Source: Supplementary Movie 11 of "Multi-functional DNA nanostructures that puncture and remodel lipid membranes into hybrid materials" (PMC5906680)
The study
The authors build small synthetic pores from DNA (about 9 nm high, 5 nm wide) carrying cholesterol anchors, add them to artificial lipid (DOPC) bilayers on a polymer cushion on glass, and use single-molecule fluorescence microscopy to test how the pores interact with membranes. There are no cells.

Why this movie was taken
It follows individual pores in thin lipid nanotubes on the membrane surface. The same three-cholesterol pore, NP-3C, was added with two different dyes so that neighbouring pores can be told apart: AF647 (green) and Cy3 (magenta), 5 pM. The lipid itself is not labelled. Left: raw TIRF images. Right: computed single-molecule positions drawn as dots. White box: the nanotube stretch analysed. Bottom strip: kymograph along that box (position against time, apparently left to right). Imaged at 91 frames per second, played at 10% of real speed; printed clock 0 to 9889 ms. Scale bar 1 µm.

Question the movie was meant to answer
How do individual pores move along a lipid nanotube, and how do they behave when they come near each other?

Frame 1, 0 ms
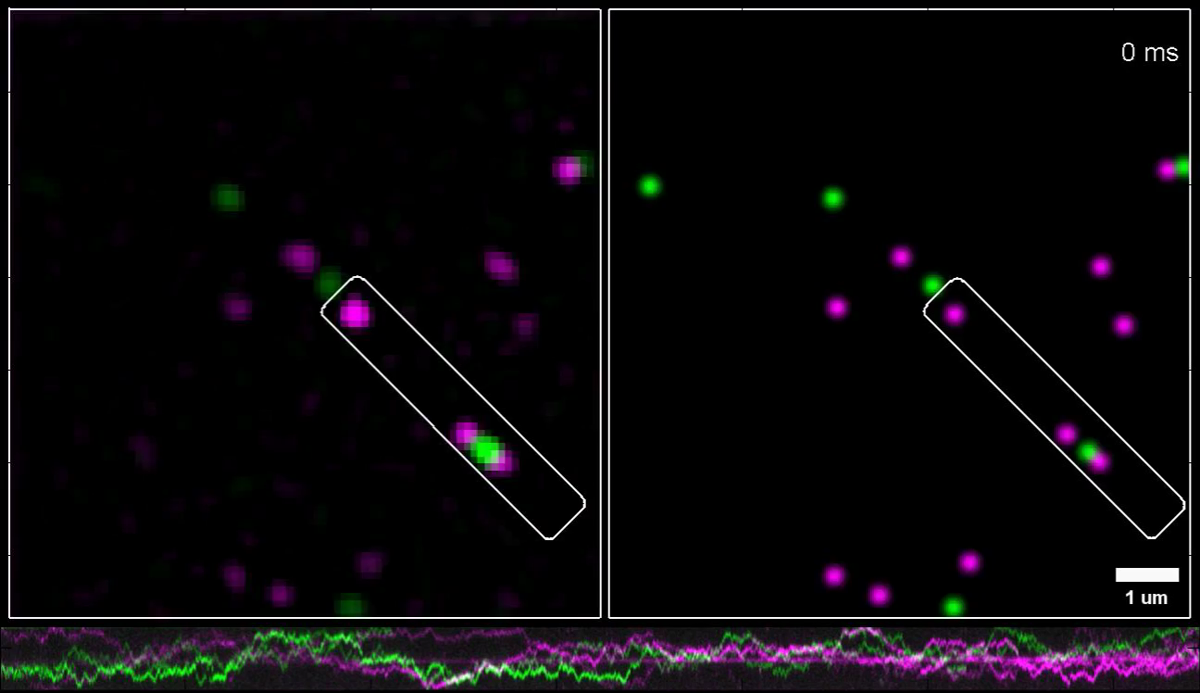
The system is a fluid DOPC bilayer carrying single DNA pores (NP-3C). Three cholesterols on each pore insert into the greasy core of the membrane and hold the charged DNA there, but leave it free to drift with the lipids. No motor acts, so any movement should be thermal diffusion. On a flat bilayer a pore can wander in two dimensions; on a nanotube, a thin cylinder of the same membrane, travel is largely confined to its length, so neighbours must meet often. The experiment asks whether meeting pores block each other, stick, or slip past, with the AF647 and Cy3 labels telling neighbours apart.

At time zero the pores are sparse enough to resolve mostly as single spots. The unlabelled tube is revealed only by its passengers: one Cy3 pore sits near one end of the roughly 5 µm boxed stretch, and a Cy3, AF647, Cy3 trio sits near the other. An AF647 and a Cy3 pore beyond the box fall on the same line, so the tube probably continues there. Within the trio, the AF647 pore and its nearer Cy3 neighbour lie about 0.2 µm apart, so their images overlap; for 5 nm-wide pores that is proximity, not proof of contact. One frame cannot separate a bound pair from a chance encounter; their later motion must.

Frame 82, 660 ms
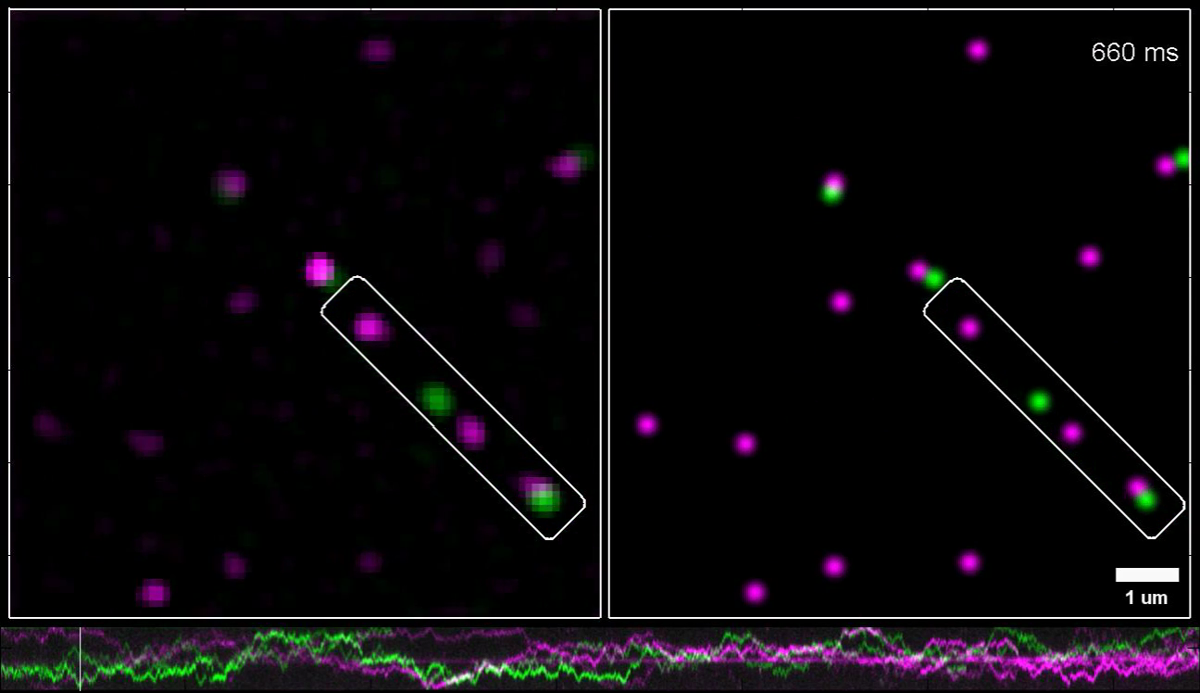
The AF647 and Cy3 pores that overlapped at time zero were not durably bound: by 319 ms they have drifted more than 1 µm apart, while the Cy3 pore at the upper end wanders to and fro along the tube. These reversals fit thermal motion.

The middle Cy3 pore behaves differently. It stays put to about 0.1 µm, probably snagged on the cushion or a membrane defect, or lying in the flat bilayer beside or beneath the tube.

By about 470 ms the single AF647 spot has split, at 561 ms AF647 signal straddles the middle Cy3 pore, and by 660 ms two AF647 pores sit about 2.3 µm apart on opposite sides of it. The original spot, brighter than either, was therefore probably two or more unresolved pores; three AF647 positions are briefly visible near 616 ms. One of them has got past the stationary Cy3 pore, so that pore does not plug the tube. It lies slightly to one side of the line the roaming pores follow, however, so it may not be on the tube at all and this is a weak test of passing. Another AF647 pore now overlaps the far-end Cy3 pore, a fresh encounter.

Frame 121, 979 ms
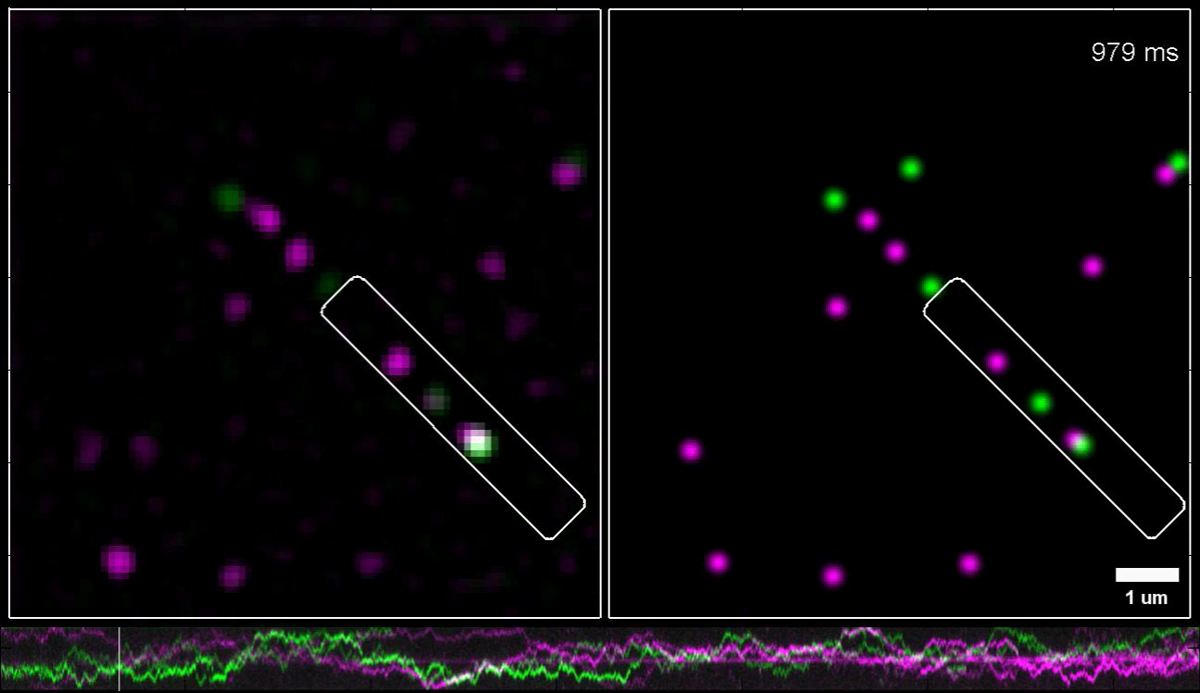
Meetings between pores remain brief, so contact does not appear to glue them together. The far-end AF647 and Cy3 pores, overlapping at 660 ms, lie about 0.6 µm apart by 715 ms. They meet again by 759 ms, are apart at 880 ms, then close up. Their order seems to flip between 660 and 715 ms, with Cy3 ending up outermost. That suggests slipping past, although the initial 0.2 µm offset leaves some doubt.

This AF647 pore has drifted about 1.3 µm inward, and the upper Cy3 pore also moves inward, while the middle Cy3 pore stays pinned. The bright mixed spot at 979 ms is probably the AF647 pore, the pinned pore and the roaming Cy3 pore crowded below resolution, not a proven complex.

Beyond the box, two Cy3 pores merge into one brighter spot at 814 ms and separate by 935 ms. Two AF647 pores there barely move, so pinning is not peculiar to the Cy3 label.

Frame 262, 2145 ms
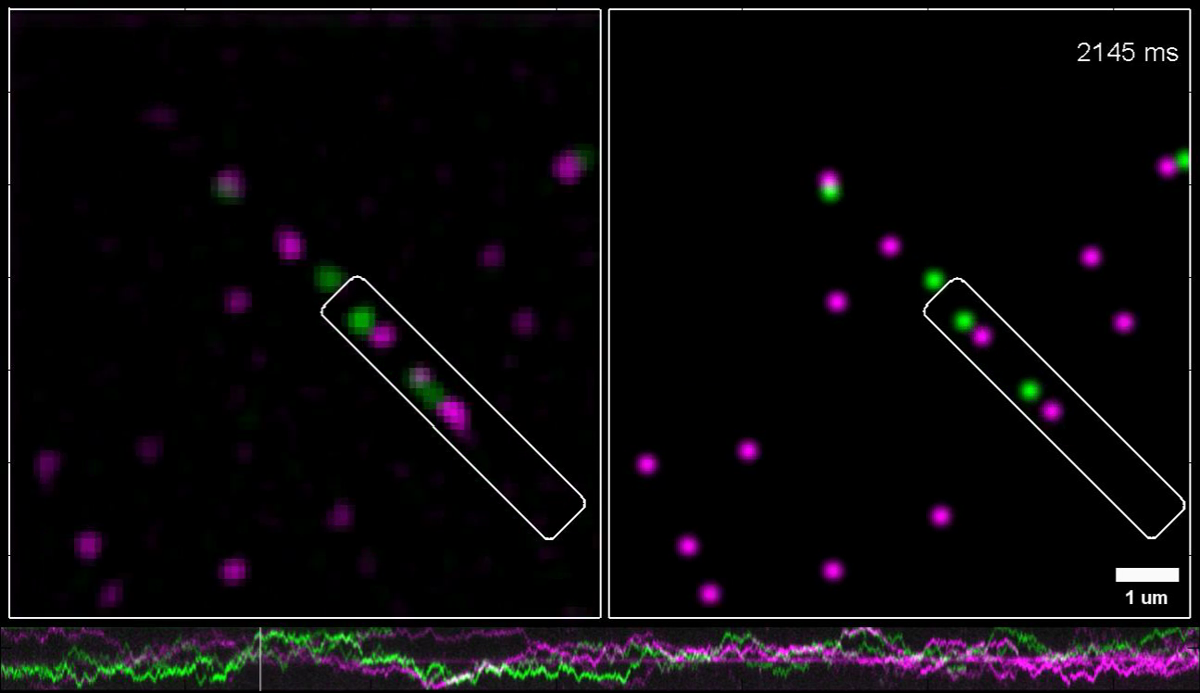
Pores keep passing one another on the tube, and here two freely moving pores change places. At about 2080 ms an AF647 pore lies outward of the innermost roaming Cy3 pore; it overlaps that pore near 2100 ms and by 2145 ms lies about 0.4 µm inward of it, and of every other pore in the box.

Until about 1947 ms the brightest AF647 spot wandered in the middle and outer boxed stretch, so one pore may have run about 2.7 µm inward in 0.2 s. That is not secure. The AF647 tracks converge near mid-tube between about 2000 and 2090 ms, and three AF647 pores are resolved in the box at about 1630 and 2120 ms, so the run may join parts of two pores' paths. Earlier the roaming Cy3 pore spread at about 1.2 µm²/s, typically 0.7 µm in 0.2 s, so a single 2.7 µm run would be a rare thermal excursion. Nothing here requires directed transport.

Mixed AF647–Cy3 spots within the box mostly form and dissolve, but the pair overlapping beyond it at 1947 and 2145 ms may be a longer encounter. The middle Cy3 pore still holds its site, its signal partly merged with a roaming Cy3 pore about 0.4 µm inward.

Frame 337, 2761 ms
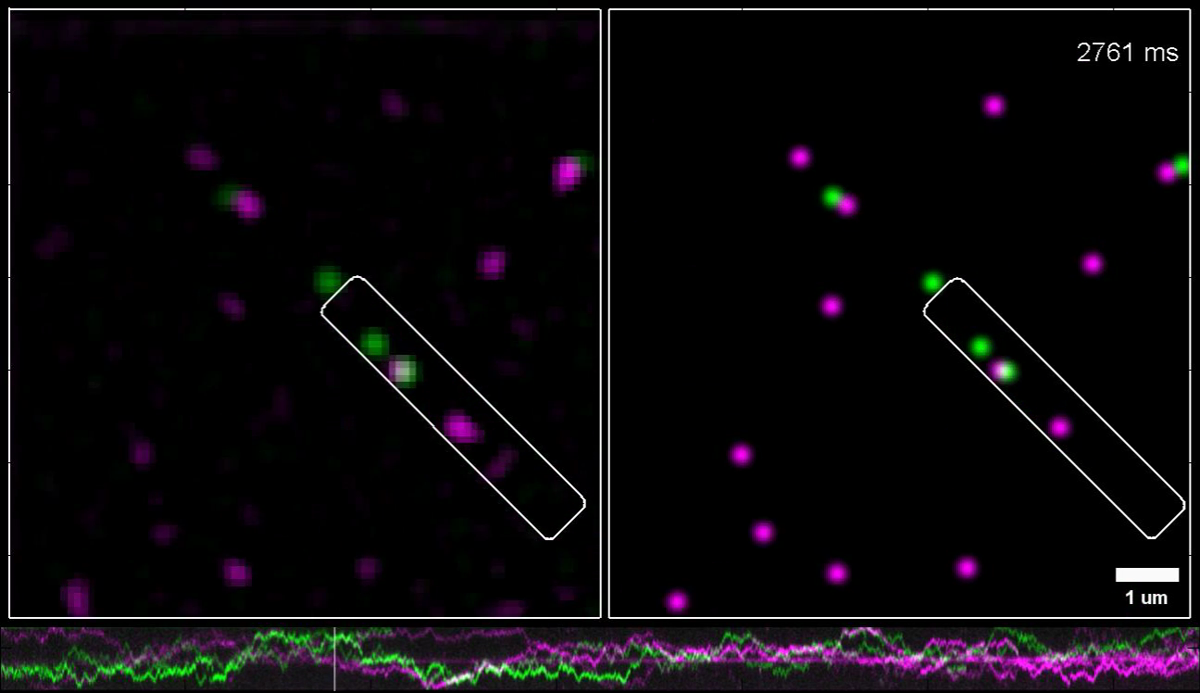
The encounter that looked longer at 2145 ms was not lasting binding either. Of the two nearly stationary AF647 pores beyond the upper end of the box, the farther one, about 2.4 µm out, stays within about 0.1 µm of one place, probably snagged, while Cy3 pores come and go. Its partner is about 0.4 µm away by 2244 ms. At 2343 ms a bright Cy3 spot, probably two unresolved pores, lies on the box side of this AF647 pore, but by 2442 ms Cy3 signal lies on both sides. One Cy3 pore has therefore probably gone past it. The stationary pore sits about 0.1 µm to the side of the roaming pores' line, so it may lie beside the tube and offer no obstacle.

Inside the box the same traffic continues without sticking. An AF647–Cy3 pair overlaps at 2244 ms, is clearly resolved by 2442 ms, and a mixed spot forms again by 2662 ms, though not certainly from the same pores. The AF647 pores have drifted back from the upper end, as expected of undirected diffusion. Three AF647 pores are resolved together near 2640 ms, so at least three share this stretch and individual identities remain uncertain.

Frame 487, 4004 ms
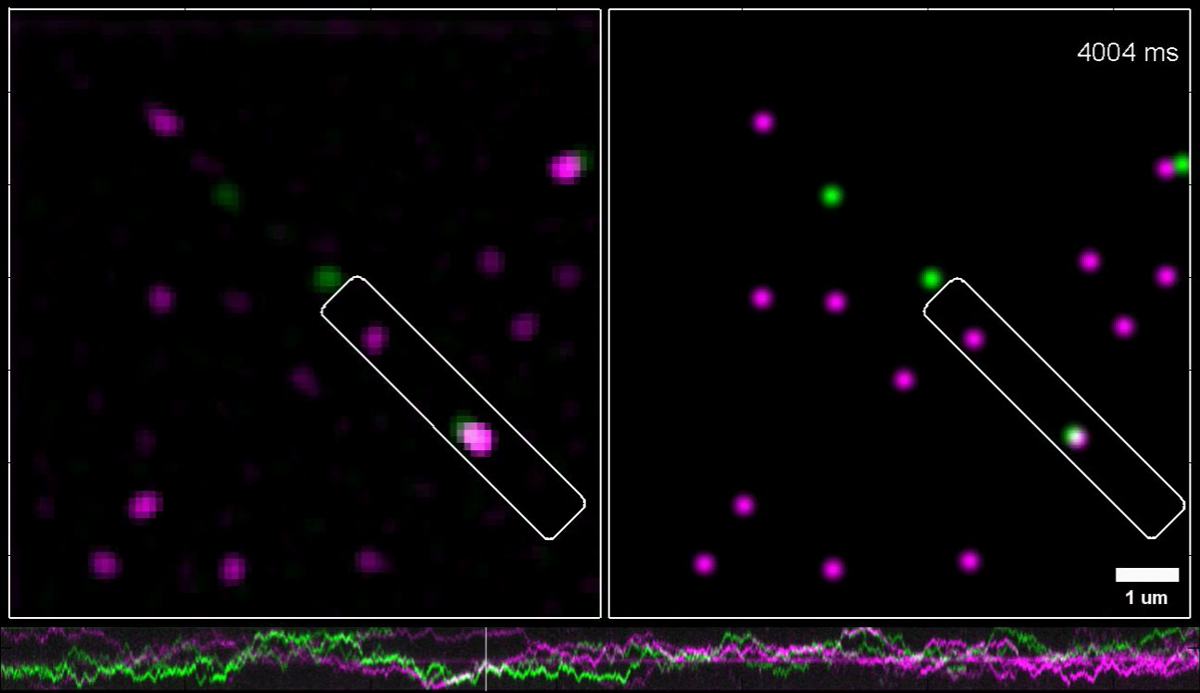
The pores have drifted toward the outer half of the tube, and here they show the first hint of travelling together. From about 3700 to 3910 ms nearly all the AF647 signal in the box moves with Cy3 as one bright mixed spot, about 0.6 µm inward. The group then breaks: near 3930 ms one AF647 pore lies about 1 µm outward of a roaming Cy3 pore, before a mixed spot re-forms by 4004 ms, about 1.2 µm inward of the 3806 ms position. Cholesterol-anchored pores may associate transiently, but independent pores crowded below resolution would look similar, so this is at most a brief association.

Before this, the stationary mid-tube Cy3 pore holds its place between 3388 and 3806 ms while AF647 pores move past it: AF647 signal lies on its inward side near 3300 ms, overlaps it at 3388 ms and lies on its outward side at 3586 ms. Because that Cy3 pore may sit beside the tube, this need not be passing on the tube itself. The mixed spot at 4004 ms again overlaps its site, so part of the brightness may be a chance meeting.

The faint AF647 signal at the upper end is last detected near 3235 ms, then disappears through exit or bleaching, while the snagged AF647 pore just beyond the box remains.

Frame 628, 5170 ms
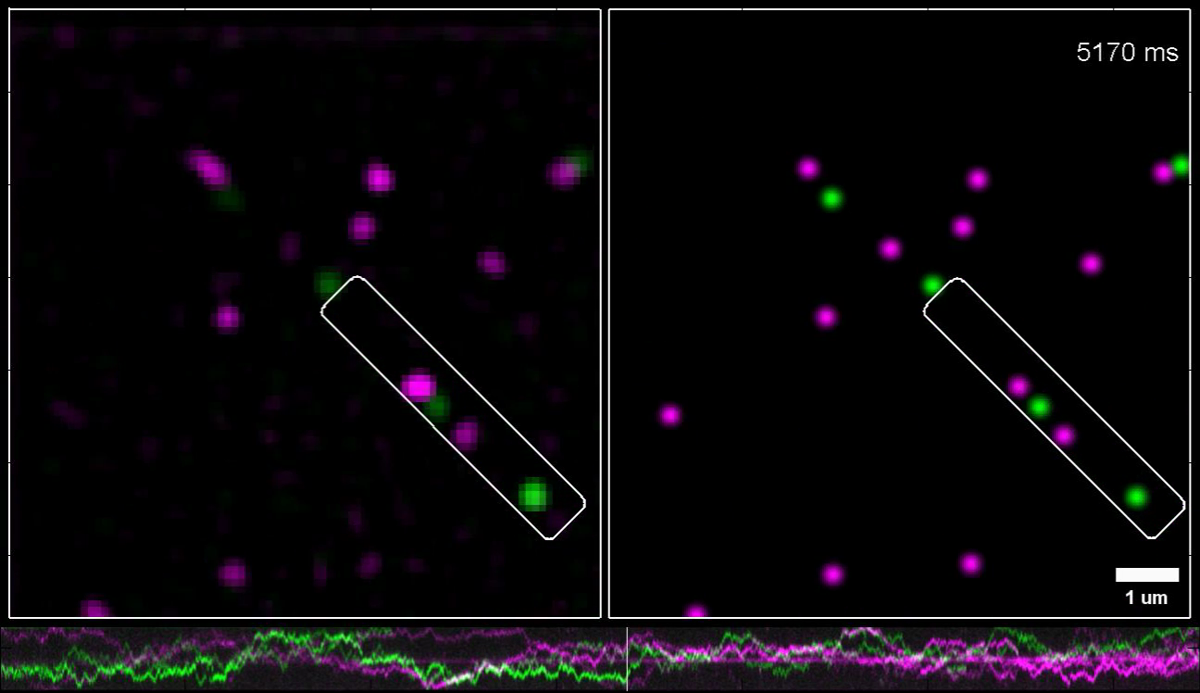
The apparent shared run did not hold, so it was crowding or a short-lived association rather than durable binding. By 4202 ms the mixed spot has separated into Cy3 and AF647 signal about 0.6 µm apart, and the brighter AF647 pore then drifts roughly 1 µm outward, away from its former partners, as a distinct kymograph track.

At 4400 ms the group spreads enough to count two AF647 pores and at least three Cy3 pores, one of them at the stationary mid-tube site. Later bright Cy3 spots are therefore probably pairs passing below resolution. One further Cy3 pore does arrive: from about 4970 ms a fainter one hovers near the outer end of the box, beyond the brighter AF647 pore.

The dimmer AF647 pore appears to move through the Cy3 group. It lies outward of at least two Cy3 pores at 4400 ms, among them at 4576 ms, inward of all the clustered ones by 4972 ms, and outward of a bright roaming Cy3 spot again at 5170 ms. If this is one pore throughout, it changed order in both directions within 0.8 s, as expected of thermal diffusion around a tube with room to pass.

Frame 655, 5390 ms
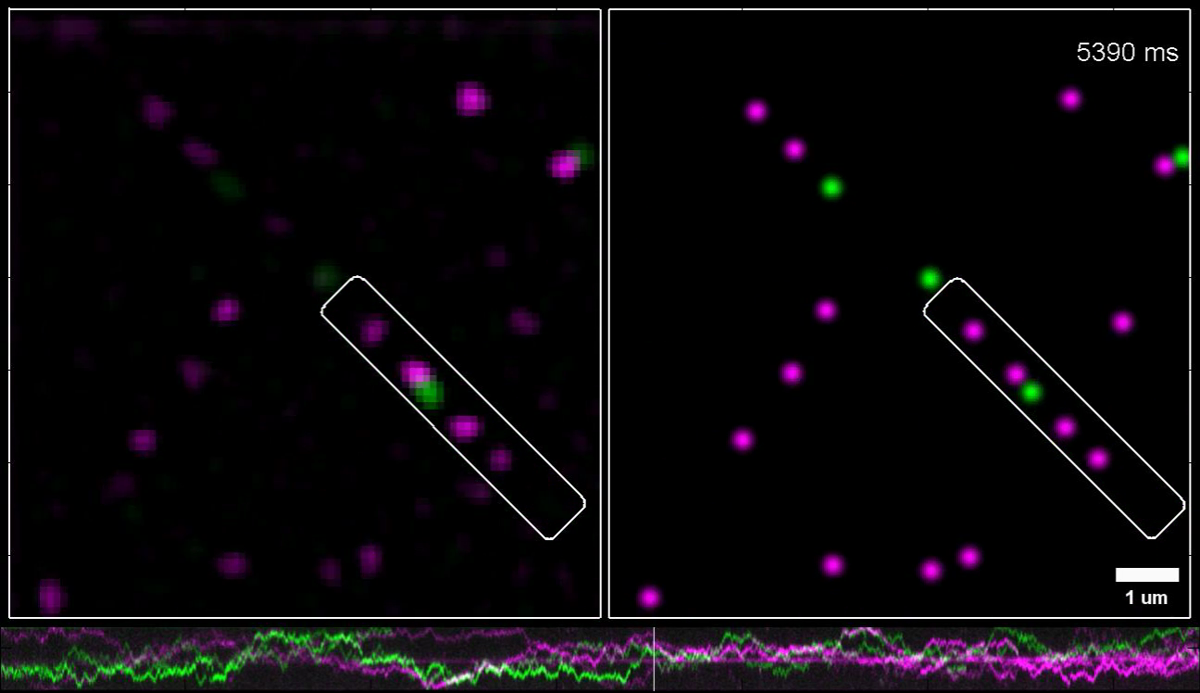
Pores continue to change places while the tube exchanges passengers with its surroundings. The bright AF647 pore runs about 1.2 µm inward from the outer end by 5214 ms, stopping just outward of the stationary mid-tube Cy3 pore. The two overlap at 5269 ms, and by 5313 ms the only AF647 signal localised in the box lies on that Cy3 pore's inner side. The AF647 pore has therefore gone past within about 0.1 s, although the stationary pore may sit beside the tube rather than on it. The dimmer AF647 pore, still separate about 1.6–1.8 µm from the upper end at 5291 ms, is no longer resolved and probably shares this spot.

The bright Cy3 spot of 5170 ms gives way to two Cy3 pores by 5269 ms, supporting the idea that it was a pair; no Cy3 pore is seen coming in past the snagged AF647 pore at the upper end. The further Cy3 pore waiting near the outer edge since about 4970 ms moves about 1.3 µm inward after 5313 ms. Crowding to four Cy3 pores, one of them stationary, has not visibly jammed the tube.

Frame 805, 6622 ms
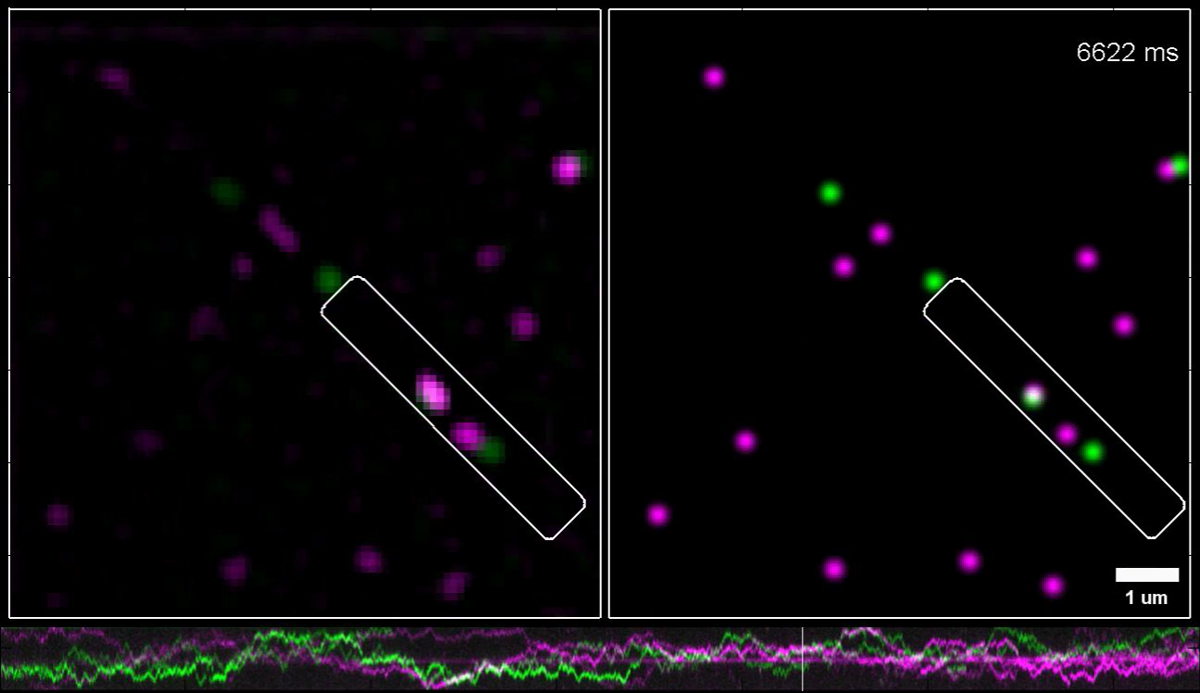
Passing continues even where the pores crowd. By 5588 ms the Cy3 pores have gathered, with two AF647 pores interspersed, into about 1.2 µm of tube, so the dimmer AF647 pore had probably been hidden rather than bleached at 5390 ms. Neither AF647 pore now matches the earlier bright one, whose signal has fallen by about half, probably because one of its dyes bleached or it had been two pores. The crowd does not lock: by 6006 ms one AF647 pore has run about 2 µm inward, past the bright roaming Cy3 spot, and by 6424 ms it is back beside it. The other AF647 pore emerges outward of the stationary Cy3 pore by 6204 ms, wanders out and partly returns.

The two recurrent Cy3 positions differ in nature. The outer one is the stationary mid-tube pore. The inner Cy3 spot roams over about 0.8 µm until roughly 6450 ms and only then lingers about 0.85 µm inward of the stationary pore, so chance crowding explains it as well as weak snagging. It is probably at least two Cy3 pores; its overlap with AF647 at 6622 ms looks like a re-encounter.

Away from the box, one AF647–Cy3 pair stays adjacent throughout but barely moves, so shared snagging could explain it as well as binding.

